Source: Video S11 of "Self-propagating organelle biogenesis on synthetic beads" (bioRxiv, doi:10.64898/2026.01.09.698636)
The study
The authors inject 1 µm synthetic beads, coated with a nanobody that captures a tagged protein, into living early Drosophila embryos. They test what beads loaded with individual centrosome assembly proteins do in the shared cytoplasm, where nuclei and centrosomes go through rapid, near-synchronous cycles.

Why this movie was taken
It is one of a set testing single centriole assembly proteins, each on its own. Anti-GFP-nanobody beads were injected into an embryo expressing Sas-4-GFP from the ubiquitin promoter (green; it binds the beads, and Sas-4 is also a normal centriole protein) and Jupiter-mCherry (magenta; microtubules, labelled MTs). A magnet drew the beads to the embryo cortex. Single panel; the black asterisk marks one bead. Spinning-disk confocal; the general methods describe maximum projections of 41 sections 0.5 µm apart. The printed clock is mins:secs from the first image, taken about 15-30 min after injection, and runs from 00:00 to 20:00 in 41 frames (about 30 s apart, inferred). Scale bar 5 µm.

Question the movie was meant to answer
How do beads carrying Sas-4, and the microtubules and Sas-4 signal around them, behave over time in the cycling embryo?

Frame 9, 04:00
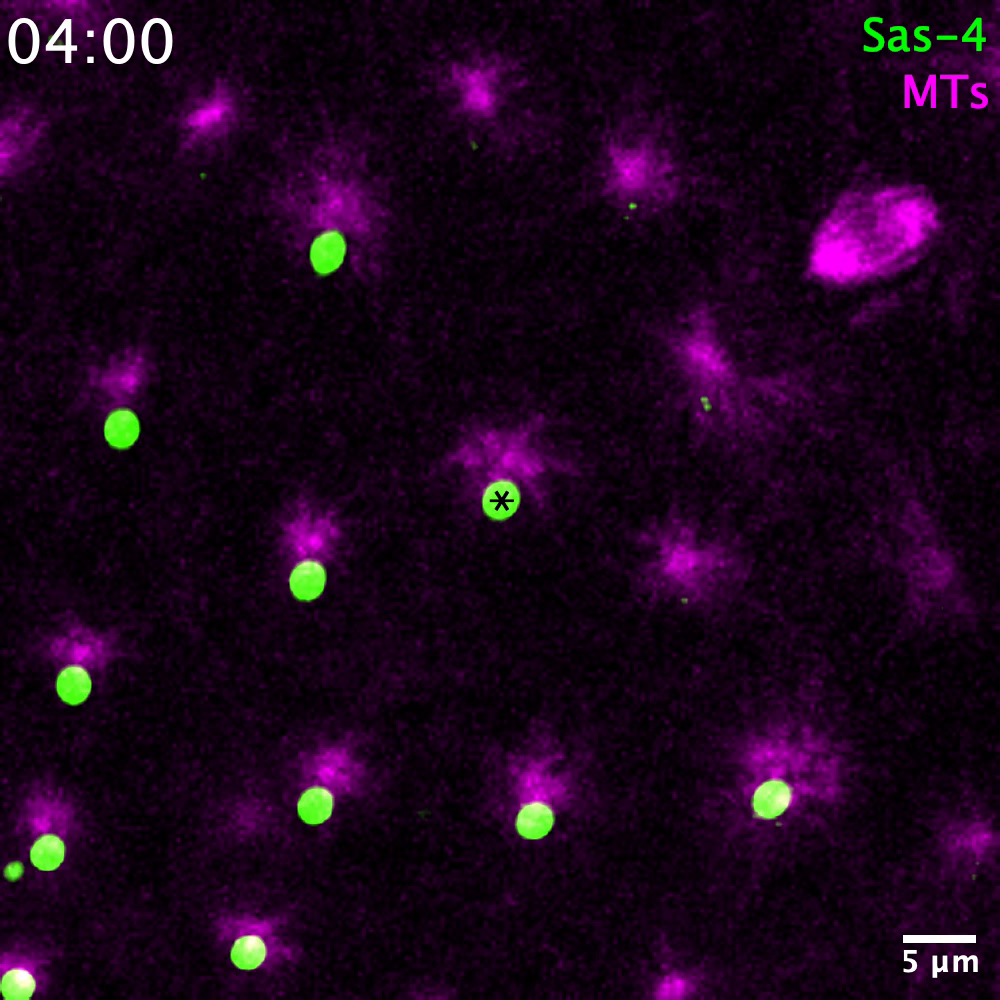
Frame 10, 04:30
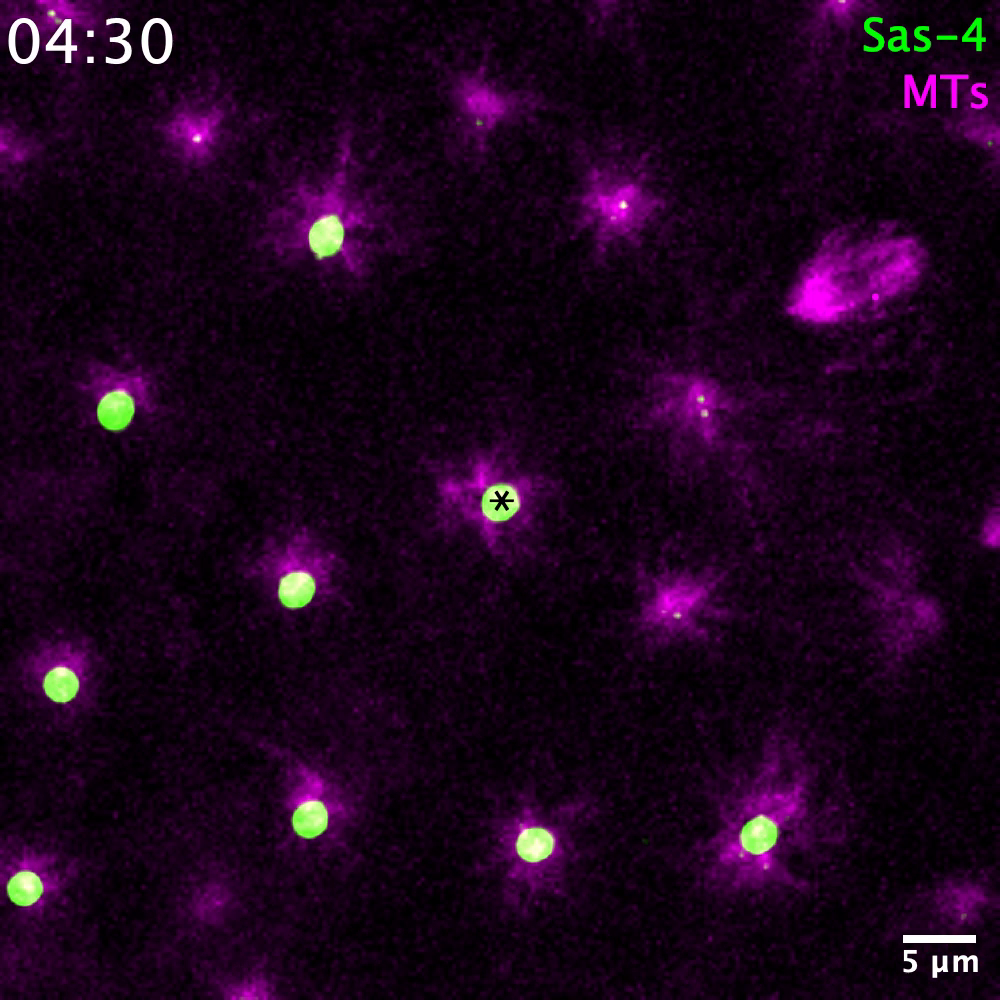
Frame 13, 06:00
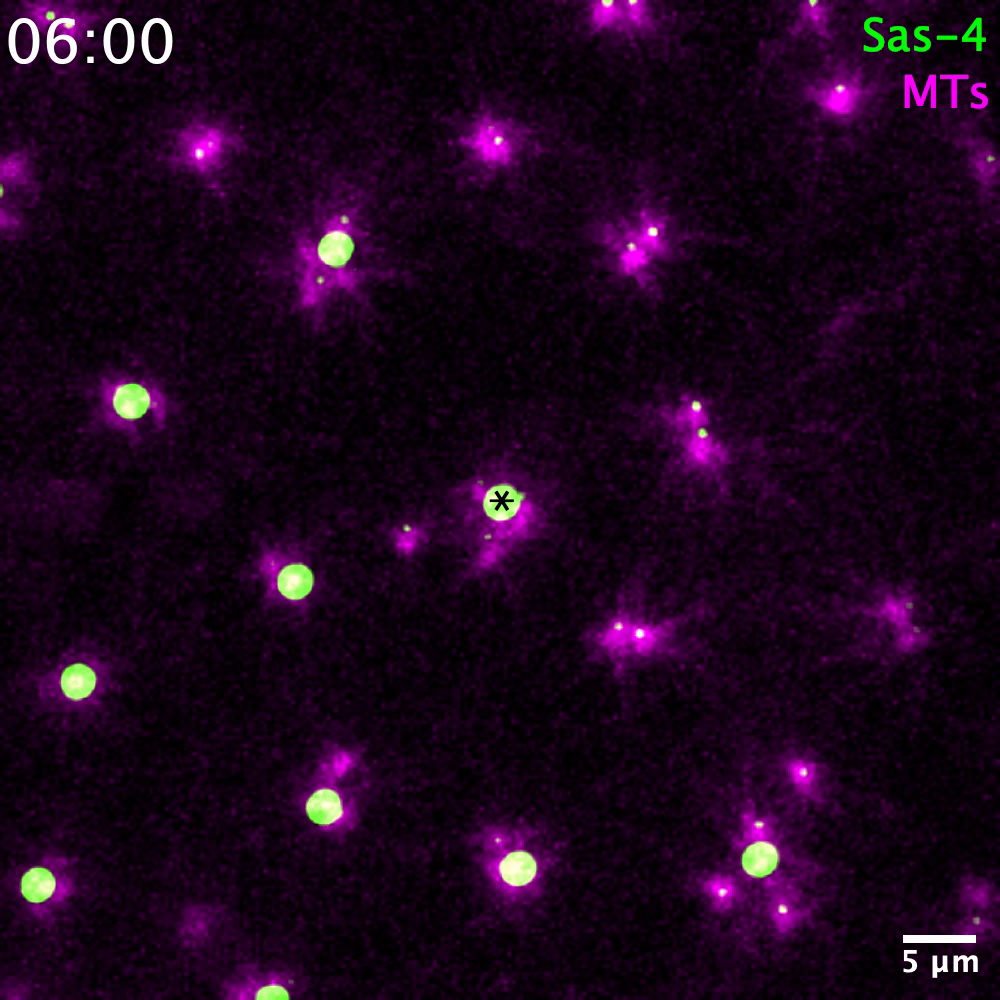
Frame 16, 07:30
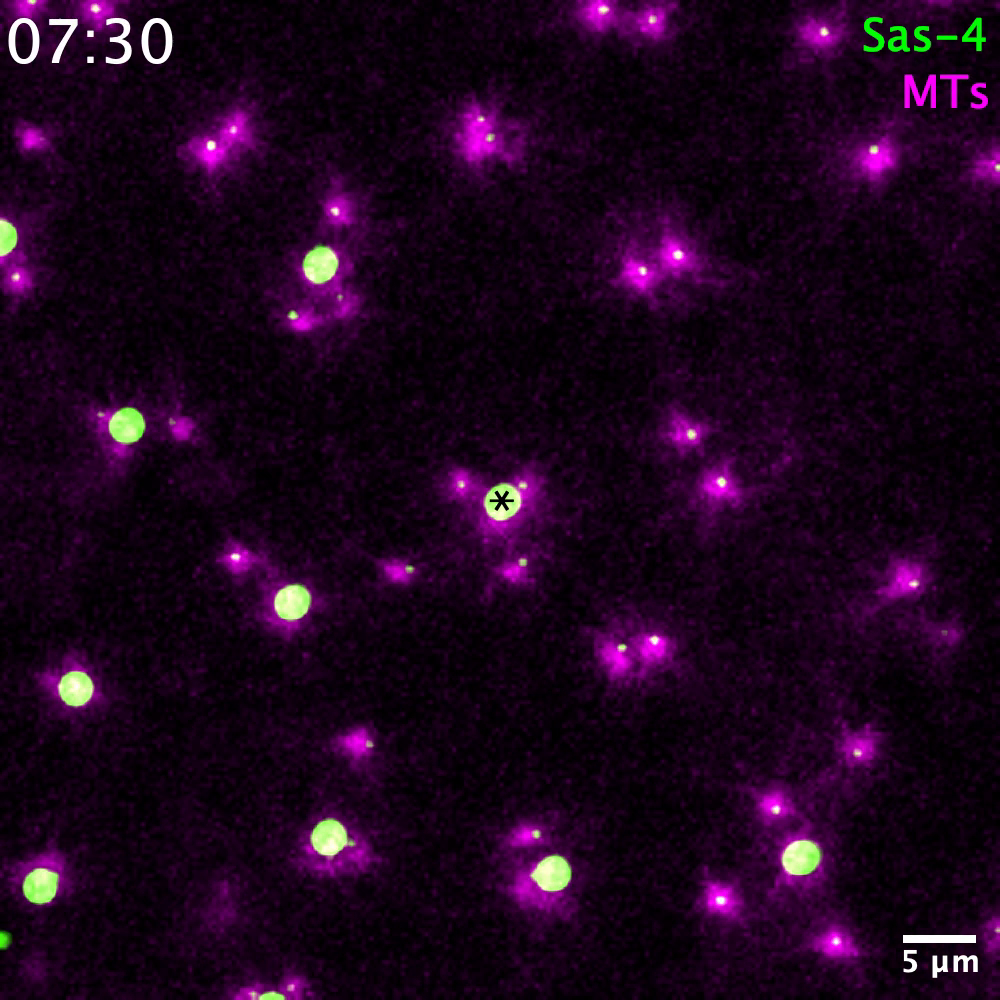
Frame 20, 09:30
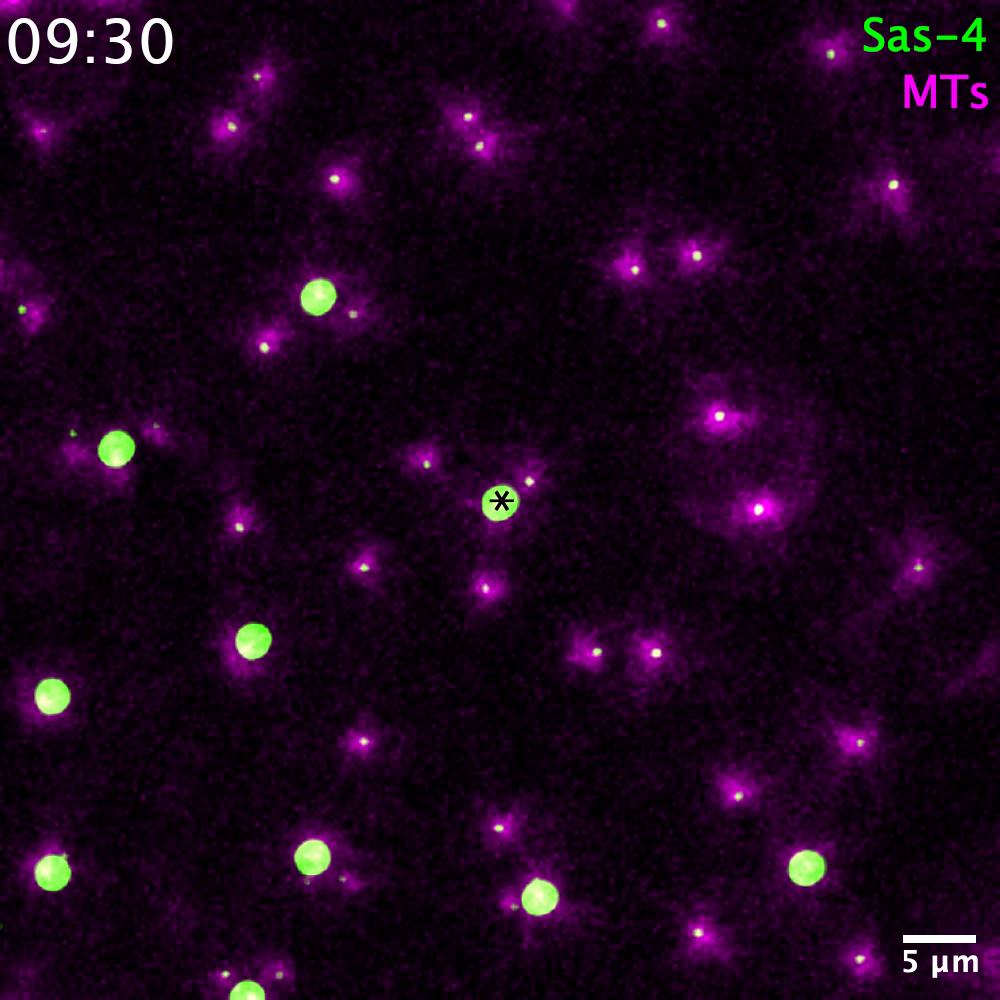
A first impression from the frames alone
One Sas-4 bead gives rise to several separate aster-bearing Sas-4 dots in one interphase. Seen: from about 05:00 the microtubule halos on several beads break into discrete foci with small Sas-4 dots. Four appear around the asterisked bead, four around the largest-array bead and about three around the bead above. They move outward by several µm. Established: a normal mother centriole makes one daughter per cycle. Inference: a surface that only displays Sas-4 may provide several assembly or maturation sites at once, so it would escape the one-daughter limit. Capture of existing centrioles is not excluded.

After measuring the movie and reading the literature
One coated bead buds several centrosome-like particles
In one fly embryo, six of eight plastic beads coated with the centriole protein Sas-4 gave off two to four small microtubule-organising particles in a single cell cycle, which the source paper already reports as something such beads often do.

The first reader saw correctly. As the neighbouring nuclei leave mitosis, the microtubule halo around the asterisked Sas-4 bead breaks into separate foci, and small Sas-4 dots appear at its rim in frames 10-12. By frames 13-14 there are four, each with its own aster. Three move away, reaching about 7, 8 and 14 µm by frame 24, while one lingers within 3 µm. The bead with the largest array also makes four, and the bead above makes three. Of eight beads that could be followed, six made two or more, one made one, and one made none that I could detect.

What this movie cannot test comes next: Plk4, Asl, Sas-6 and fine structure are not imaged, and earlier capture of centrioles is hidden by the saturated bead and the 15-30 minutes before imaging. Still, no free dot came within 13 µm of the asterisked bead in frames 1-9, and one captured centriole would give two products, not four. One bead at the top edge did have dots nearby from the start; it left the field and was not scored.

In the next cycle, two of the asterisked bead's four particles clearly become pairs, a third shows a faint second dot, and the farthest still looks single at 20:00. So some particles behave like duplicating centrosomes, and not all are shown to. The authors also describe duplicating and non-duplicating particles. The asterisked bead releases nothing further, yet the bead above makes a second set.

In other movies, judged by eye on sampled frames, Asl-WT beads shed particles while Asl beads that cannot bind Plk4, Sas-6/Ana2 beads under Plk4 RNAi, and Plk4 beads do not. The Ana2 and Asl-GFP movies were too crowded to score.

The interpretation is partly right. Several assembly sites on one surface is the authors' own explanation: they state that 1 µm beads frequently produce several particles, propose a Turing-like Asl/Plk4 system, show Plk4 dots on Asl beads, and count zero to four particles per Ana1 bead (model). A surface that only displays Sas-4 is wrong: Sas-4 mutants that fail to recruit Polo and Asl make no asters or particles. Plk4 on Sas-4 beads remains an inference.

The legend of this movie says Sas-4 beads generate these particles. Fig S12 was read only through the text. What remains is a count of eight beads in one selected embryo: a clean confirmation of a published result.

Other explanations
1. Capture then release of endogenous centrioles. For: nanobody could bind Sas-4-GFP on centrioles; saturated bead face; imaging began 15-30 min after injection; one edge bead had dots nearby from the start. Against: none within 13 µm of the asterisked bead in frames 1-9, none within 4 µm of 9 of 10 beads in frames 1-8; one centriole would give two products, not four; Sas-4 mutant data. About 0.05.
2. Amorphous Sas-4 clumps. For: green dots cannot tell; one of four particles stayed single and one paired only faintly. Against: each has an aster, two clearly pair, and CLiPs on other beads have an Asl torus and CenSpark label. About 0.04.
3. One particle that divides quickly. Against: four dots emerge around the rim within about 2 min. About 0.01.
4. Projection or display artefact, or asters drifting in. Against: tracks start at the rim. Below 0.01.

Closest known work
Nearest: the source preprint 10.64898/2026.01.09.698636 (opened): same phenomenon, movie and explanation; it counts CLiPs per bead for Ana1 (Fig S7), not Sas-4 in what I opened. Left as new: only a count of eight Sas-4 beads.
PMC10659181 (passages opened): Turing model for one or several PLK4 peaks on a centriole; same proposed mechanism, no beads.
PMC1885955 (passages opened): DSas-4-GFP overexpression drives de novo centriole-like structures in unfertilised fly eggs but not templated overduplication; no scaffold surface.
PMC7328145 (abstract only): Sas-6/Ana2 particles need Sas-4, not Plk4. PMC9014216 (abstract only): review of de novo formation.

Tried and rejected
Capture before release: not seen for the asterisked bead, with a detector that does find endogenous centrioles and emerging dots; one edge bead had dots nearby and was not scored. Display or focus artefact: rejected. Automatic count within 4 µm: undercounts attached and departed dots, so totals are by eye. Global dot and pair counts: rejected as stand-alone tests because endogenous centrosomes contribute. 'All four particles pair': withdrawn on checking tracks. Unusually large broods versus Fig S7: too few beads, selected movie.

